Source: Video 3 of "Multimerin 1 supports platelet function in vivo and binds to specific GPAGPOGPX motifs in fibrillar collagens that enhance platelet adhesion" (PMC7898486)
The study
The authors generated mice lacking multimerin 1 (Mmrn1), an adhesive protein stored in platelets and endothelial cells, and test what it does in platelet adhesion, in living vessels and on coated surfaces.

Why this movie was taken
It is the wild-type (Mmrn1+/+) example of the vessel injury test; companion movies show Mmrn1-/- and Mmrn1+/- mice. A mesenteric arteriole of a living mouse was treated with 250 mmol/L ferric chloride and filmed by intravital epifluorescence microscopy (x32 objective, recorded on videotape). Single greyscale panel; platelets are labelled with calcein AM and appear bright. The label at lower right gives minutes, presumably after injury (4 min in the first frame, 15 min in the last); the clock at upper left is the recorder's (1:54:35 to 2:05:52). Many frames are repeats, and whether the recording is continuous is not stated. No scale bar; the meaning of "2H" is not given. The genotype is taken from the video number, not from a label in the frames.

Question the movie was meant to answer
How do labelled platelets behave in a wild-type arteriole after ferric chloride injury, where in the vessel, and how does this change with time?

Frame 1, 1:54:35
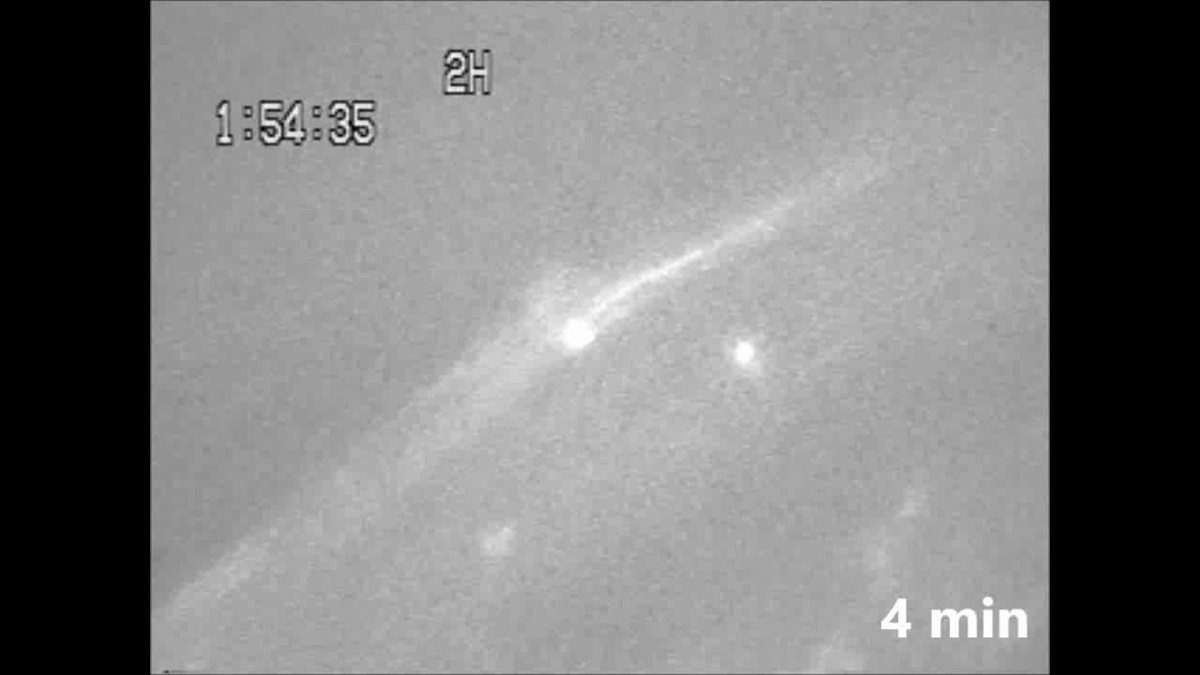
Platelets circulating in this mesenteric arteriole normally pass over an endothelium that keeps them quiet with nitric oxide, prostacyclin and an anticoagulant surface. Ferric chloride, applied from outside, damages that lining by oxidation. In this model, injured wall, adsorbed plasma proteins such as von Willebrand factor and altered red cells capture platelets through GPIb and integrins; activated platelets then release granule contents, generate thrombin with the coagulation system and recruit more platelets through fibrinogen bridges. Multimerin 1, released from platelet and endothelial stores, could strengthen these attachments. This wild-type vessel supplies the baseline against which its loss is judged.

At 4 min, platelet accumulation is limited and patchy. Calcein-labelled platelets give an elongated signal along what is probably one vessel margin, with a narrow intense stretch ending at a compact bright body; that body could be a small aggregate or a brightly labelled leukocyte. A second compact body and fainter patches lie apart from this band, and no large mass fills the field. The opposite wall is not clear, so the lumen may extend into the hazy region beside the band. One frame cannot separate adherent platelets from moving ones, or show flow direction.

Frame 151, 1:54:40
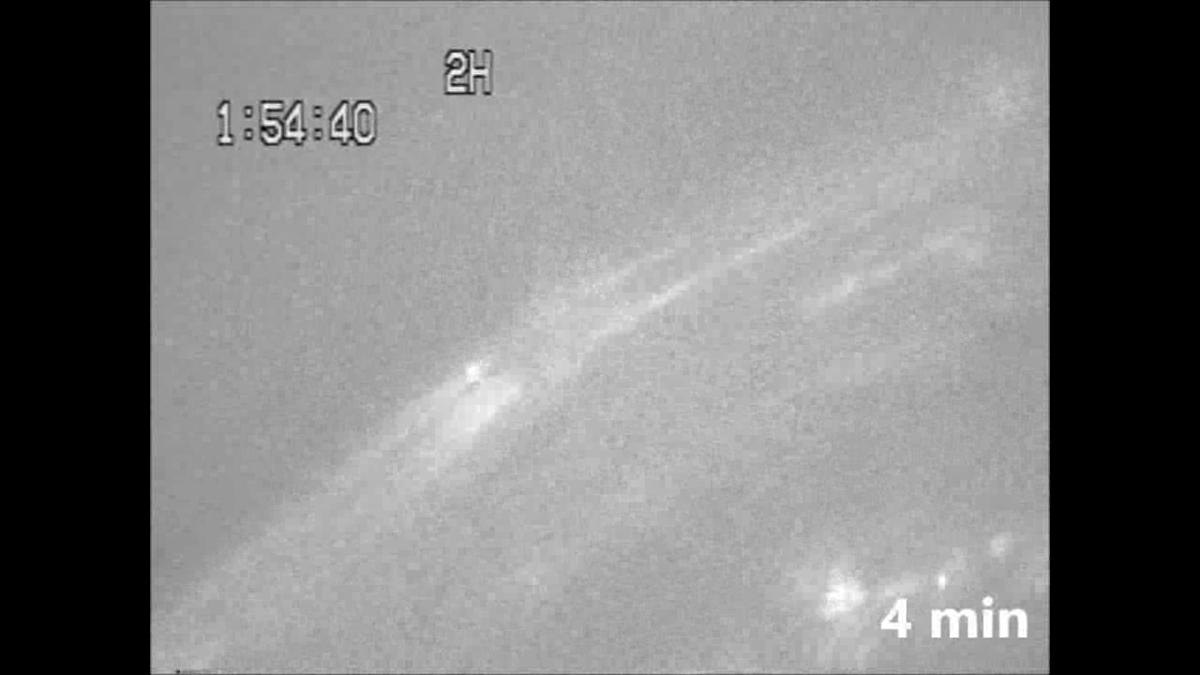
Platelets are still mostly in transit through an open arteriole, but the first lasting attachment has begun. Within about a second, both compact bodies from the first frame have gone, so they were probably passing or briefly held cells or small aggregates. Calcein-labelled platelets repeatedly light up the same vessel margin, where the intense stretch breaks up, lengthens and fades from second to second, as expected of platelets streaming near the wall. Red cells generally push platelets outward in flowing blood, which favours contact with injured wall.

Against this traffic, one small body appears on that margin at 1:54:38 and is still there, almost unmoved, more than two seconds later. GPIb tethering alone usually gives brief stops, so integrin engagement is probable here.

The bright bodies on the far side of the lumen, beyond a darker gap, all travel the same way and more slowly than the streaks. They probably belong to a neighbouring vessel, perhaps a venule, not to this arteriole's opposite wall. One tiny point among them stays in place from 1:54:36. No aggregate grows progressively.

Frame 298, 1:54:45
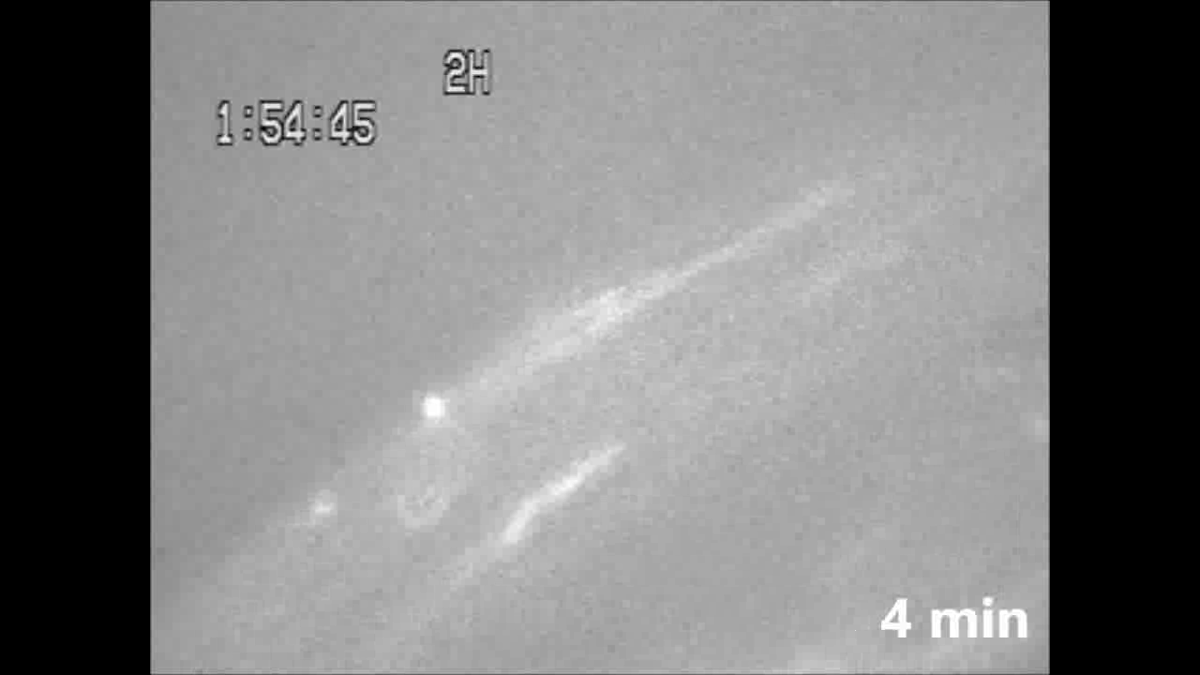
Some platelets now hold on to the injured wall for seconds while most still stream past, so capture is real but sparse and mostly reversible. The body that attached at 1:54:38 stays until about 1:54:42, nearly five seconds, creeping along the wall before it is lost. A second appears upstream of it at 1:54:42 and a third at 1:54:44; both are still held at the end. Two smaller ones stay only about half a second.

The first two creep the same way along the vessel, by roughly an eighth of its width in several seconds. Such slow translocation suggests that flow drags them while bonds break and re-form, and it probably marks the downstream direction. In other injury studies, GPIb-von Willebrand factor bonds support such holding until integrins lock platelets down; each body could also be a small aggregate or a labelled leukocyte.

Cells beyond the dark gap move the opposite way, which fits a venule paired with this arteriole. The tiny fixed point among them disappears only in the last half second, after about nine seconds. The lumen remains open, and no thrombus has begun to grow.

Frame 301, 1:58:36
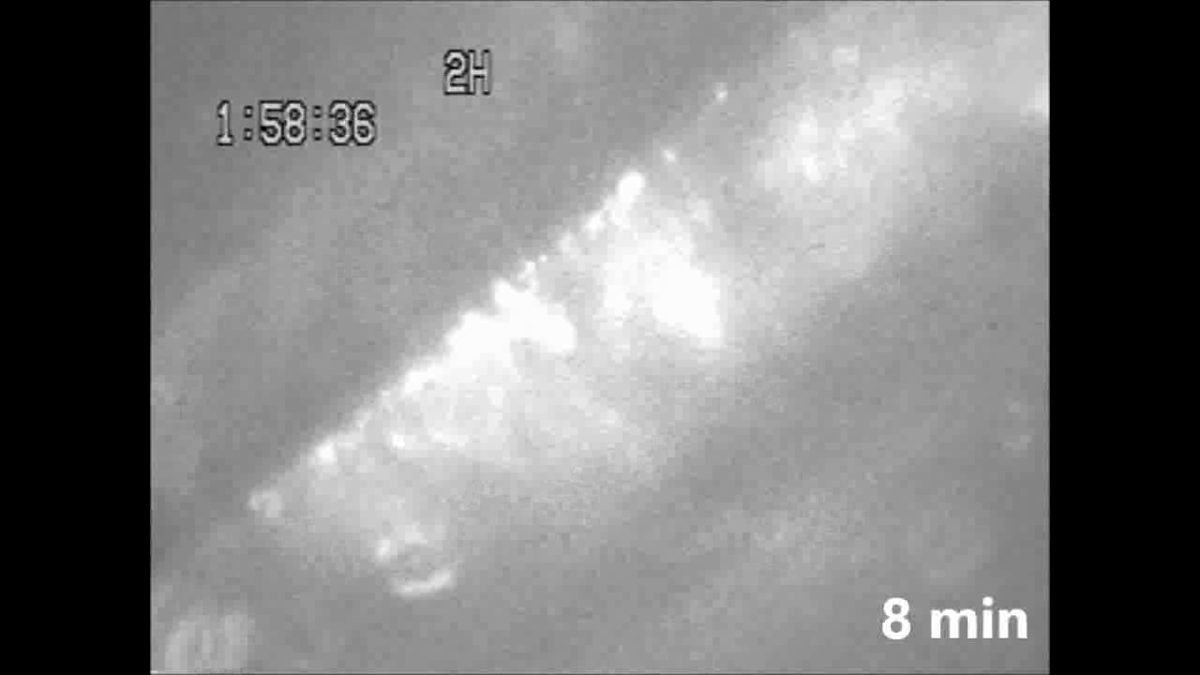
The injured arteriole has gone from brief platelet capture to thrombus formation. The recording skips nearly four minutes, so neither the onset nor the rate of growth is visible, and the field or focus may have shifted. Calcein-labelled platelets now form a nearly continuous, beaded lining along one sharply outlined wall, merging into dense clumps that bulge into the lumen. Another large mass lies deeper within the vessel outline, and hazier deposits continue along it. This patchy pattern suggests many attachment sites whose aggregates enlarge and merge.

Underneath, integrin αIIbβ3 has probably become activated, so fibrinogen and von Willebrand factor bridge platelet to platelet, while ADP, thromboxane and thrombin recruit more. Released multimerin 1 could reinforce these contacts, but this wild-type vessel alone cannot show that. The gain in signal is too structured to be only a brightness change. The far wall remains indistinct, and one frame cannot show whether blood still flows past the masses or how firmly they hold.

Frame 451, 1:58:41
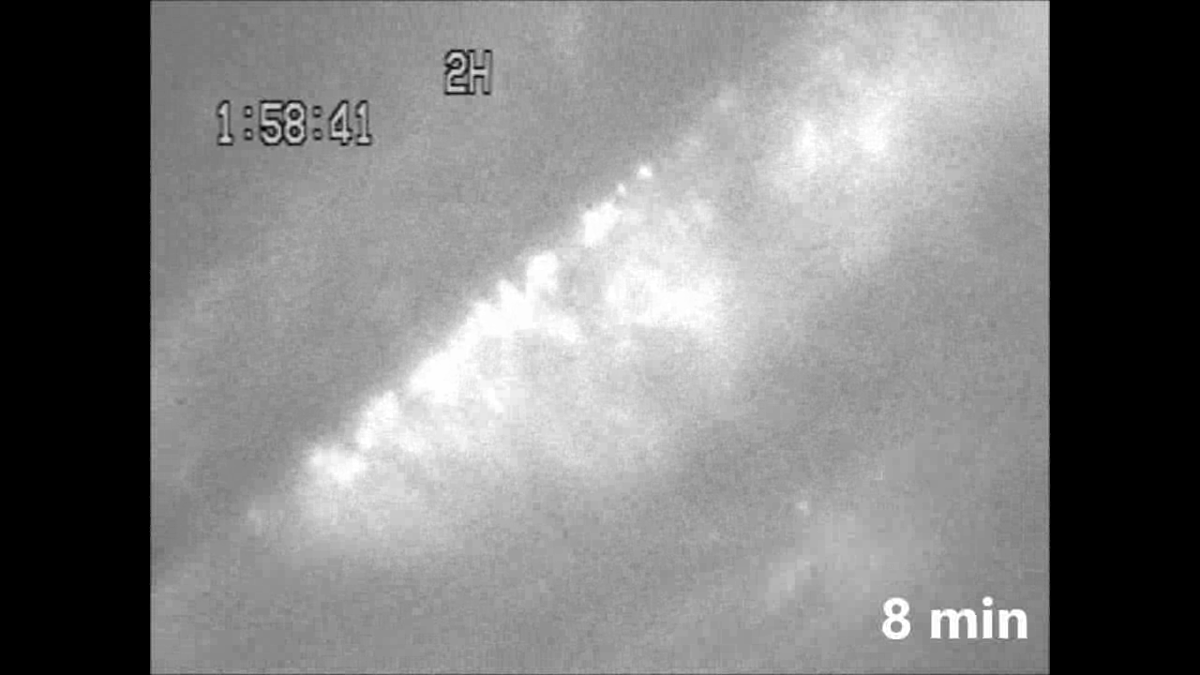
The arteriole now holds a thrombus that withstands flow at its core but keeps remodelling at its ends. The middle of the calcein-labelled lining does not move measurably for five seconds, unlike most contacts at 4 min, so these platelets have probably moved from GPIb tethering to integrin-locked adhesion.

At the upstream end, a compact clump appears on the wall at about 1:58:38, creeps slightly toward the lining and then widens abruptly at 1:58:40. A step this sudden suggests that a ready-made aggregate joined it, more than single platelets added one by one. Past the downstream end, another body slides along the wall in the first second and is lost, and by 1:58:41 the last clump of the lining also begins to creep downstream.

The large deeper mass keeps its position throughout, but its dense edge fades at about 1:58:38 and briefly brightens again near 1:58:41. Loosely bound platelets may be shed and replaced, though focus could do the same. Other bodies and streaks along the wall come and go within a fraction of a second, so blood probably still passes and the vessel is not shown to be occluded.

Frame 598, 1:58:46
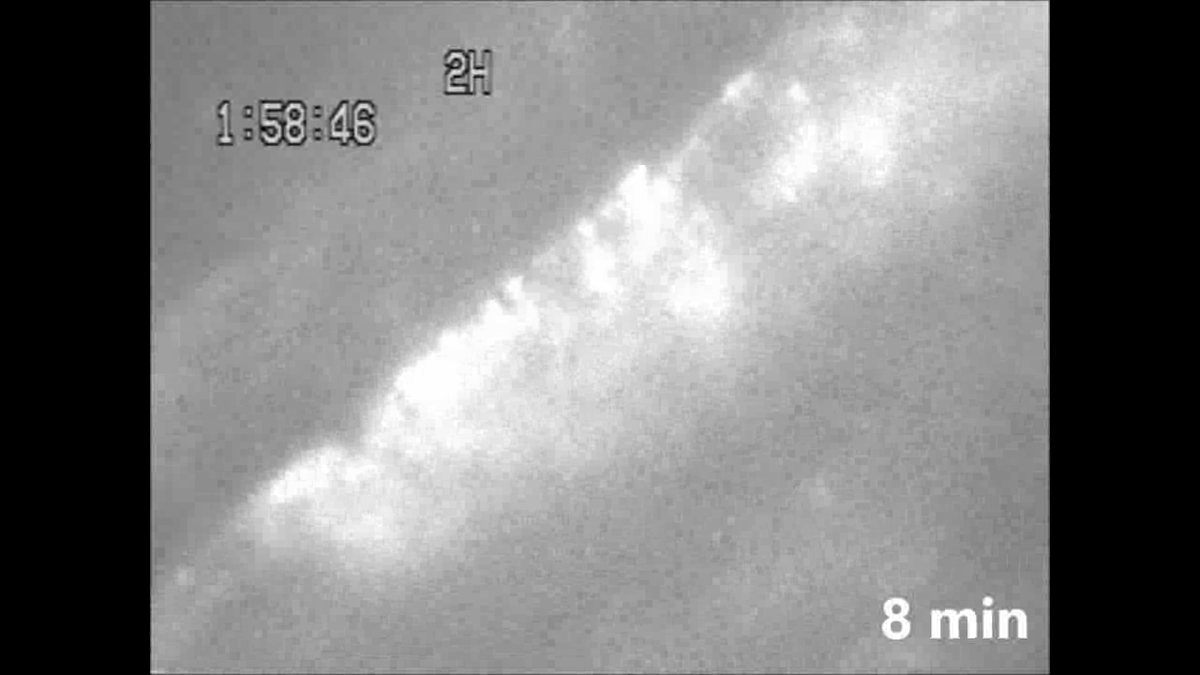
The thrombus holds its upstream and middle parts still while its downstream end slides along the wall and catches new material. Most clumps in the calcein-labelled lining stay exactly in place, but the last one creeps downstream by about a fifth of the vessel's width over five seconds. Flow is probably dragging platelets whose wall bonds break and re-form, and part of this clump shifts abruptly in the last second.

Two captures follow beyond that end. A small aggregate settles on the lining at about 1:58:43 and stays. At 1:58:44 a bright body rolls a short way along the wall, stops within about a quarter of a second and remains fixed to the end. Rolling followed by arrest is what the switch from GPIb to activated αIIbβ3 would produce, and these pieces extend the thrombus downstream.

At the upstream end, a denser, hazier deposit appears on the lumen side of the clump at 1:58:43 and persists. Short streaks and bodies still come and go beyond both ends, so blood probably still flows. The deeper mass again brightens and dims without moving, making focus a likely part of its changes.

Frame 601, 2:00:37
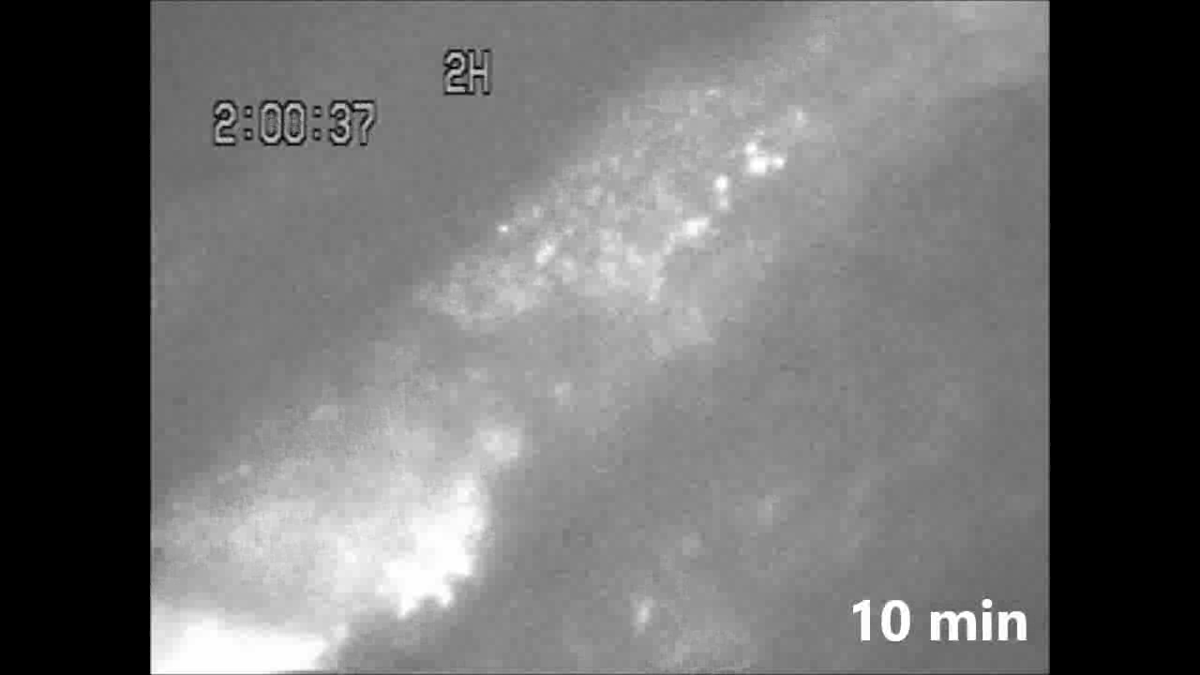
The thrombus now looks unevenly built: platelets are packed into large masses toward one end of the visible segment, while much of the rest carries a thinner, grainy deposit. The recording skips almost two minutes, and the field and focus have probably moved, so the loss of the beaded lining cannot be read as detachment; embolization, new growth elsewhere or a different view could each explain it.

Calcein-labelled platelets form a dense, lobed mass along the margin opposite the former lining, with an even brighter accumulation beside it. The lobes probably reflect small aggregates joining a growing thrombus, where locally concentrated ADP and thrombin would keep recruiting platelets. Farther along, many fine points resemble single platelets or tiny clusters spread over the wall facing the objective, with brighter clumps at one edge. Automatic gain may dim these sparser deposits.

One frame cannot show whether blood still passes, so occlusion is unproven.

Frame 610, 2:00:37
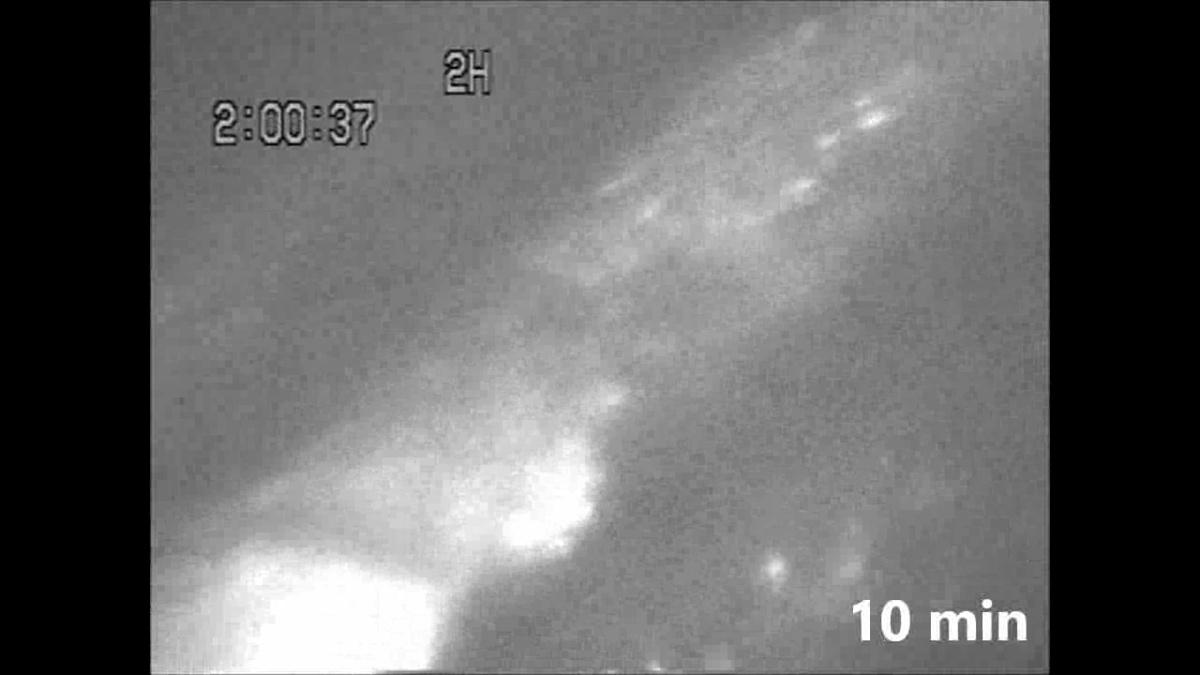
The thrombus holds together and shows no real growth within this second: the lobed mass, its small neighbouring clump and the bright deposits farther along all move together along the vessel's axis. A stage shift or tissue movement explains this better than platelets sliding in unison, and it also smears the fine grainy deposit, so its loss of detail is not detachment. The apparently enlarged brightest mass has mostly come into view; it is a broad platelet accumulation across much of the visible vessel width, though saturation hides its internal packing.

Before the movement blurs the field, one short streak crosses the gap between the grainy deposit and the lobed mass and is gone almost at once. It is probably a passing cell, so some blood may still thread past the deposits. Bodies beyond the lobed edge also change rapidly, but they may lie in a neighbouring vessel and cannot prove this arteriole is open.

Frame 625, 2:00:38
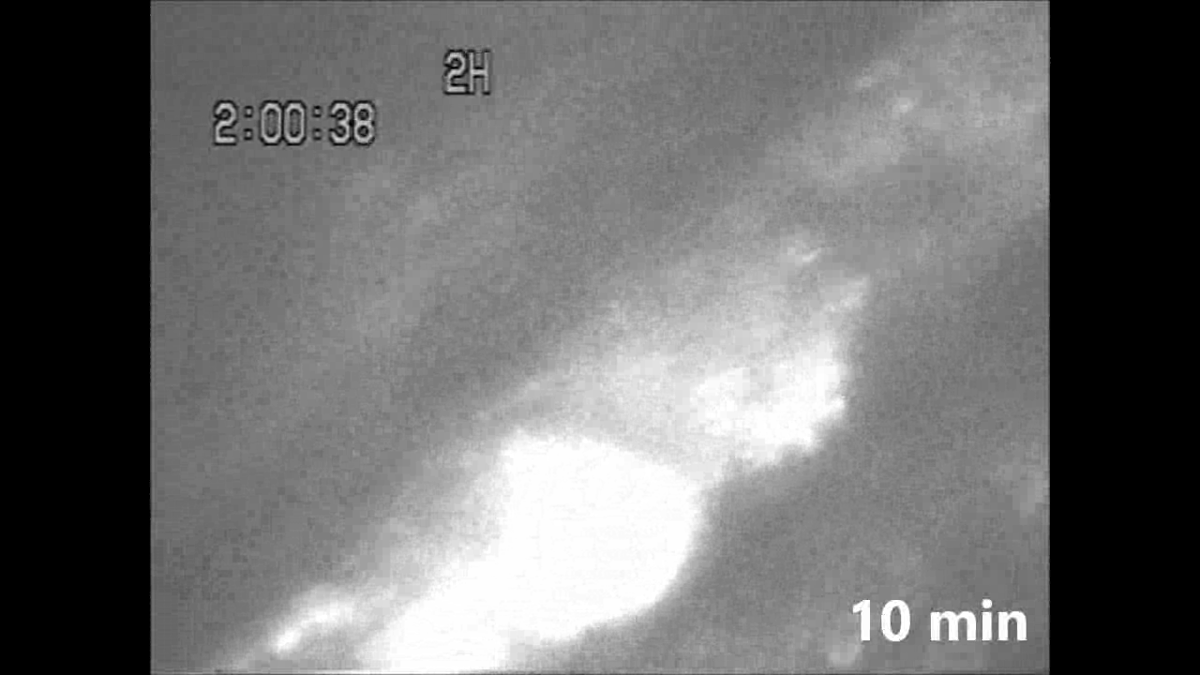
The thrombus behaves as a firmly attached structure: the lobed mass and the larger mass beside it keep their spacing and outlines while the whole field slides along the vessel, as if the operator is following the arteriole. More of the thrombus therefore comes into view, and this is not growth. The larger mass now shows a smooth, rounded end, a long tail along the vessel and a separate elongated clump near the opposite margin, so calcein-labelled platelets occupy a longer stretch of injured wall than was visible before. Probably several attachment sites have grown toward one another, with αIIbβ3 bridges and perhaps fibrin, which is unlabelled here, holding each mass together.

A dimmer strip remains between the larger mass and the opposite margin. It may be residual lumen, but haze from out-of-focus platelets could look the same. A small point appears near the tip of the lobed mass only at the end; it may be a passing cell, so flow remains possible but unproven.

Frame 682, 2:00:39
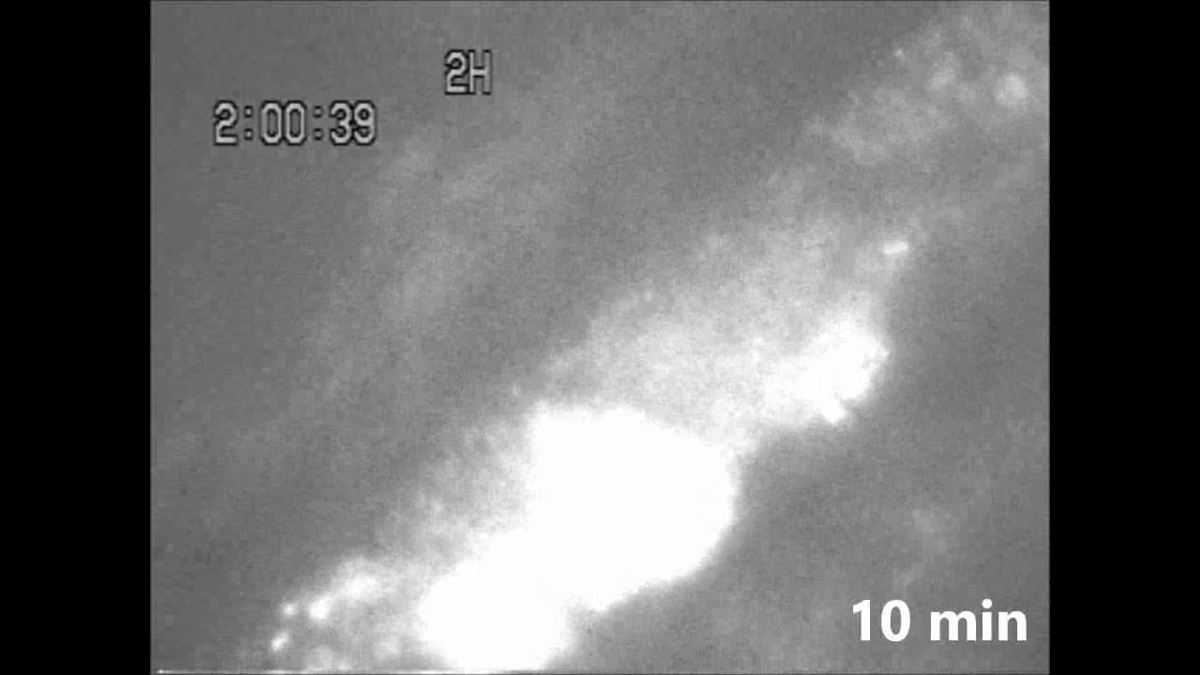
The thrombus stays anchored while its platelets keep a fine, aggregate-by-aggregate structure, and blood is probably still moving past it. With the field steadier and sharper, the elongated clump near the opposite margin resolves into a string of small calcein-labelled clusters, and the grainy deposit farther along reappears as separate points. This supports many neighbouring capture sites, not one growing plug. The tail of the largest mass now looks like a second rounded mass, mostly because a small field shift brings more of it into view.

A faint streak appears in the notch between the two main masses and is gone in a fraction of a second, probably a platelet or leukocyte carried along the thrombus surface. It makes residual lumen on that side more likely. A small tooth on the lobed edge appears about then and persists, perhaps a newly caught aggregate, though focus could have revealed it. The point near the lobed tip, earlier read as possibly passing, moves with the mass and is probably attached.

